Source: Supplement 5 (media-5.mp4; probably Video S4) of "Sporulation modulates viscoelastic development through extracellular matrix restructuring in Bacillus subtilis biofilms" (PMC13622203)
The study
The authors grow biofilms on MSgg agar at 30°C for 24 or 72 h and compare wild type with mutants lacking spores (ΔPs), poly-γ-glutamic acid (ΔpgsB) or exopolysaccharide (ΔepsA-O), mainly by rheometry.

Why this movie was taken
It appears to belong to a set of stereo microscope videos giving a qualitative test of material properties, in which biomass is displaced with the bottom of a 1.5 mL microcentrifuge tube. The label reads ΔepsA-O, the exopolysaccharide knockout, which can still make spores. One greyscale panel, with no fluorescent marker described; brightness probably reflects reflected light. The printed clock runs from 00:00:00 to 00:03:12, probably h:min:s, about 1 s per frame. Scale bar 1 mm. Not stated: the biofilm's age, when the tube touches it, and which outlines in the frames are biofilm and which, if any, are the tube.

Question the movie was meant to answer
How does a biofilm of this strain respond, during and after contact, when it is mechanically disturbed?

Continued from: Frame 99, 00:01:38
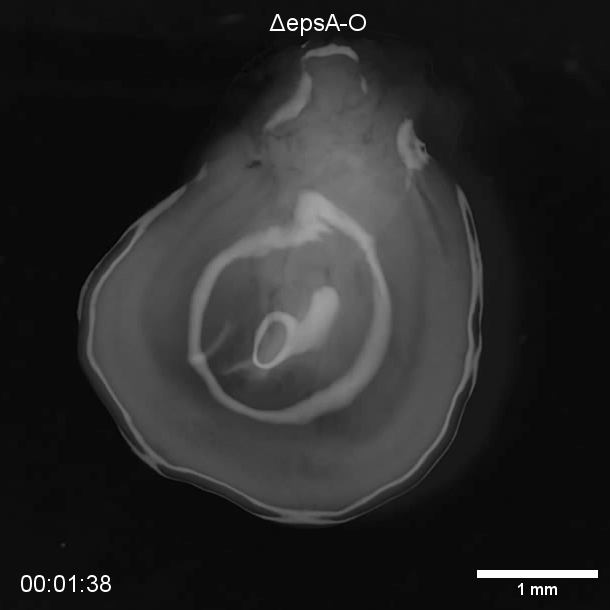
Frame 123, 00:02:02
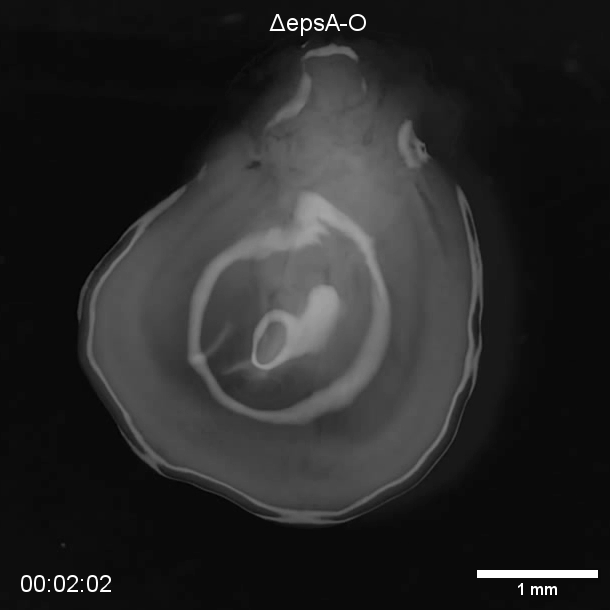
The colony is relaxing ever more slowly: nearly two minutes after the push, slopes are still easing while the displaced mass keeps its overall form. On the hollow's floor the mirrored streak broadens by about 0.04 mm and hardly lengthens, so the surface there is still creeping, more slowly than before. The rim on the heap side and the flank beside it moves inward by about 0.01 mm, and the dark pit drifts about 0.005 mm toward the hollow, half or less of the pace a minute earlier.

The heap's slopes change too. The faint tail of the highlight at its foot disappears, the band along one flank fades by about a fifth and the bright patch on the other loses about half its area, although the outline and the tip stay put. Local slopes there are probably easing, though surface drying or a thinning liquid film could do the same.

This gradual decay, without an abrupt stop, suggests that the poly-γ-glutamic acid, protein and packed cells rearrange over a range of times. A weak yield stress may support what remains of the heap, but a very viscous mass under a shrinking driving force would look the same.

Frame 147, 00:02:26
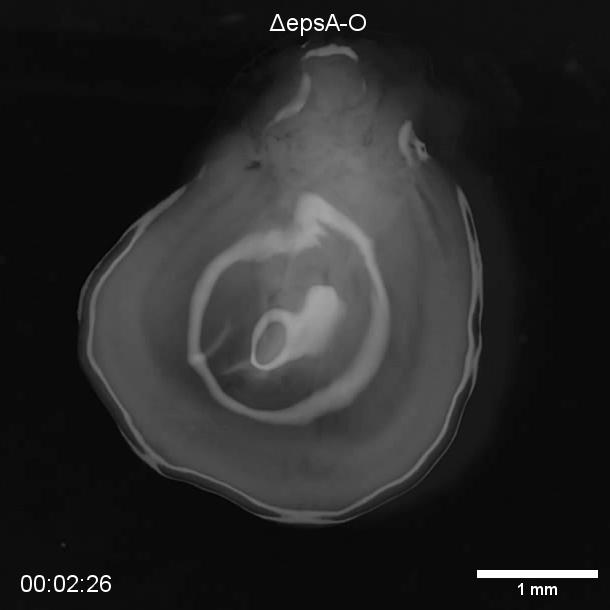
The colony is approaching rest: over these 24 s the hollow, heap and outer margin keep their positions to within about 0.03 mm, but creep has not stopped. The rim on the heap side moves inward by 0.007–0.01 mm and the dark pit drifts about 0.004 mm the same way. On the hollow's floor the mirrored streak broadens by about 0.02 mm and its end beside the heap becomes blunter, while the highlights on the heap's flanks thin. Cells and hydrated matrix are therefore probably still rearranging, although drying or a draining liquid film could also alter these reflections.

The jagged edge on one flank persists. Compared with the first half minute after contact, when the rim moved by almost 0.1 mm in nine seconds, this slowdown means that most of the remaining deformation is retained on this timescale. Movement that keeps slowing without halting fits very slow viscous flow at least as well as a weak yield stress in the matrix left without exopolysaccharide.

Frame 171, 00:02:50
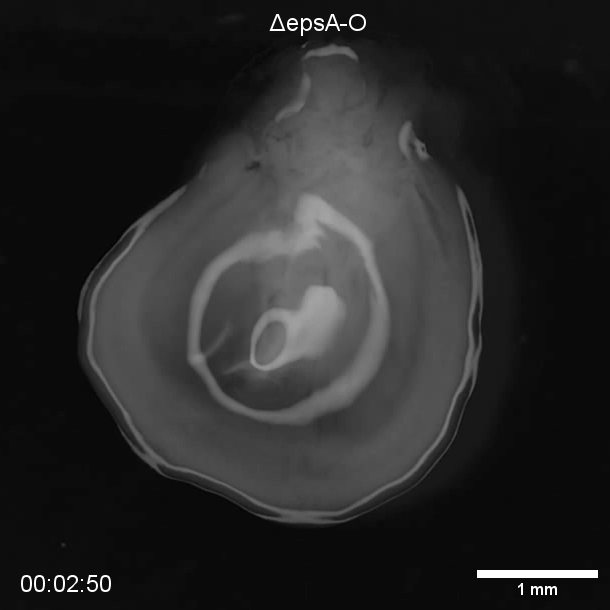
The colony is close to mechanical rest but still creeping. Over another 24 s the hollow, heap and outer margin stay in place to within about 0.03 mm, while the rim on the heap side edges inward by 0.007–0.009 mm. On the hollow's floor the mirrored streak widens by about 0.02 mm, the end nearest the heap becomes slightly blunter and the loop it joins shifts by about 0.01 mm. The last small highlight near the heap's tip on one flank fades out. Hydrated matrix and cells are probably still rearranging, though drying or a draining liquid film could alter the reflections without any cell movement. Embedded marks such as the dark pit now drift by only about 0.003 mm, near the limit of what can be measured.

The pit and the jagged flank survive. More than two and a half minutes after the push, the matrix lacking exopolysaccharide has kept its heap and hollow, so any elastic recovery in this period was small. The lasting shape still fits a weak yield stress or very slow flow, and this interval does not separate them.

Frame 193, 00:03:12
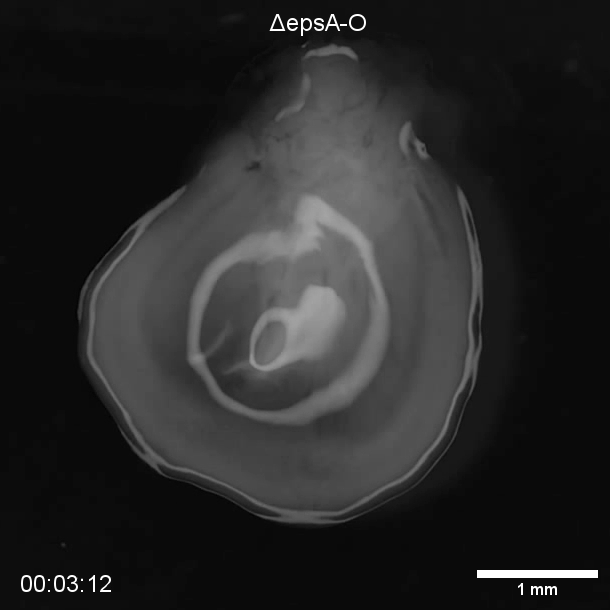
The colony ends the movie nearly at rest but not fully arrested. Over the last 22 s the rim on the heap side still moves inward by 0.004–0.006 mm, the mirrored streak on the hollow's floor widens by about 0.015 mm, and the highlights on the heap's flanks fade a little more. That creep is some thirty to fifty times slower than in the first seconds after contact. The hollow, heap and outer margin otherwise hold their places, and the dark pit and jagged flank remain.

Three minutes after the push, the biomass has therefore smoothed its fine relief and partly refilled its hollow but kept a heap. It behaves as a soft, cohesive, very viscous paste: it yields, levels quickly for about ten seconds and then ever more slowly over minutes. Poly-γ-glutamic acid, protein fibres and packed cells or spores probably provide that cohesion without exopolysaccharide, though the movie cannot apportion their roles. In other work, colonies of this genotype dissolve when immersed in water (PMC12934947), which fits a mass that is not permanently cross-linked. A weak yield stress, and elastic recoil missed while the view was blocked, remain possible.

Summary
This *B. subtilis* colony is cells in a matrix lacking exopolysaccharide, probably held together by poly-γ-glutamic acid, protein fibres and cell packing. Before contact (00:00:00–00:00:05) it is a smooth, glossy, gently lobed dome about 3.3 mm across. A shadow falls at 00:00:06, and an object, probably the tube or hand, moves back and forth and hides it from 00:00:07 to 00:00:13. By 00:00:14 it has yielded: a hollow occupies the formerly mottled centre, and displaced biomass is heaped about 1 mm beyond one side, still joined to the rest. The far outline is largely intact, but the mirrored band there now runs about 0.1 mm from the edge instead of 0.3 mm, so the whole dome has probably drained and flattened.

Relaxation is visible from the first seconds. The hollow's mirrored ring tightens from about 1.74 mm at 00:00:15 to 1.70 mm at 00:00:17 and 1.62 mm at 00:00:26, while the heap's flanks even out and the floor groove fades. Matte texture and a dark pit near the heap's foot drift 0.04–0.05 mm toward the hollow between 00:00:26 and the end, so biomass itself flows back. The movement has a fast part of about ten seconds and a slow part lasting a minute or more, and is still faintly measurable at 00:03:12. The hollow, heap and pit remain. The colony thus behaves like a soft, very viscous paste that flows under load and then levels ever more slowly.

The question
The movie answers partly. The response after contact is clear: the biomass stays cohesive, smooths fine relief, flows partly back into the hollow and keeps its heap. Compare 00:00:00 with 00:00:15 for the displacement, 00:00:17 with 00:00:26 for fast levelling, and 00:01:14 with 00:03:12 for slow creep on the hollow's floor. The response during contact is not answered, because the colony is hidden from 00:00:07 to 00:00:13; fast elastic recoil could have been missed. Force and depth are unknown, and a weak yield stress cannot be separated from very slow flow.

Companion movies give a comparison. Wild type, ΔPs and ΔpgsB, which should all make exopolysaccharide, tear into ragged holes that expose the dark surface beneath and change much less over the next two and a half minutes; the ΔPs hole stays near 0.37 mm². Here no open, ragged hole is seen. This suggests that exopolysaccharide lets the colony hold a torn edge, in line with work in which losing *eps* compromised biofilm mechanical stability (PMC7555405) and left colonies that dissolve in water (PMC12934947). One movie per strain, with uncontrolled strokes, cannot prove it.

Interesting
1. The heap keeps a pit, jagged texture and fine dark lines through 00:03:12 while the hollow's floor smooths, and the pit is carried toward the hollow. It may be embedded debris, or the colony may be mechanically uneven, perhaps because a BslA- or TasA-rich skin was folded into the heap. I am fairly sure of the persistence and drift, unsure of the cause. Fluorescent BslA or TasA, sections through the heap and Δ*bslA* or Δ*tasA* strains would test it.

2. The mirrored streak on the hollow's floor appears at about 00:00:41 and broadens to the end, as the rim slows. Drifting texture nearby favours creeping biomass, but fluid seeping from matrix or agar could add to it. The change is clear, its cause uncertain on the floor itself. Tracking embedded beads with height profiling, under controlled humidity, would separate them.

3. Two faint streaks on the hollow's floor change little from 00:00:15 to 00:03:12 while the surface above moves. They could be biomass adhering to agar, or scratches in the agar; confidence is low. Confocal imaging of labelled cells, and of the agar after washing, would tell.

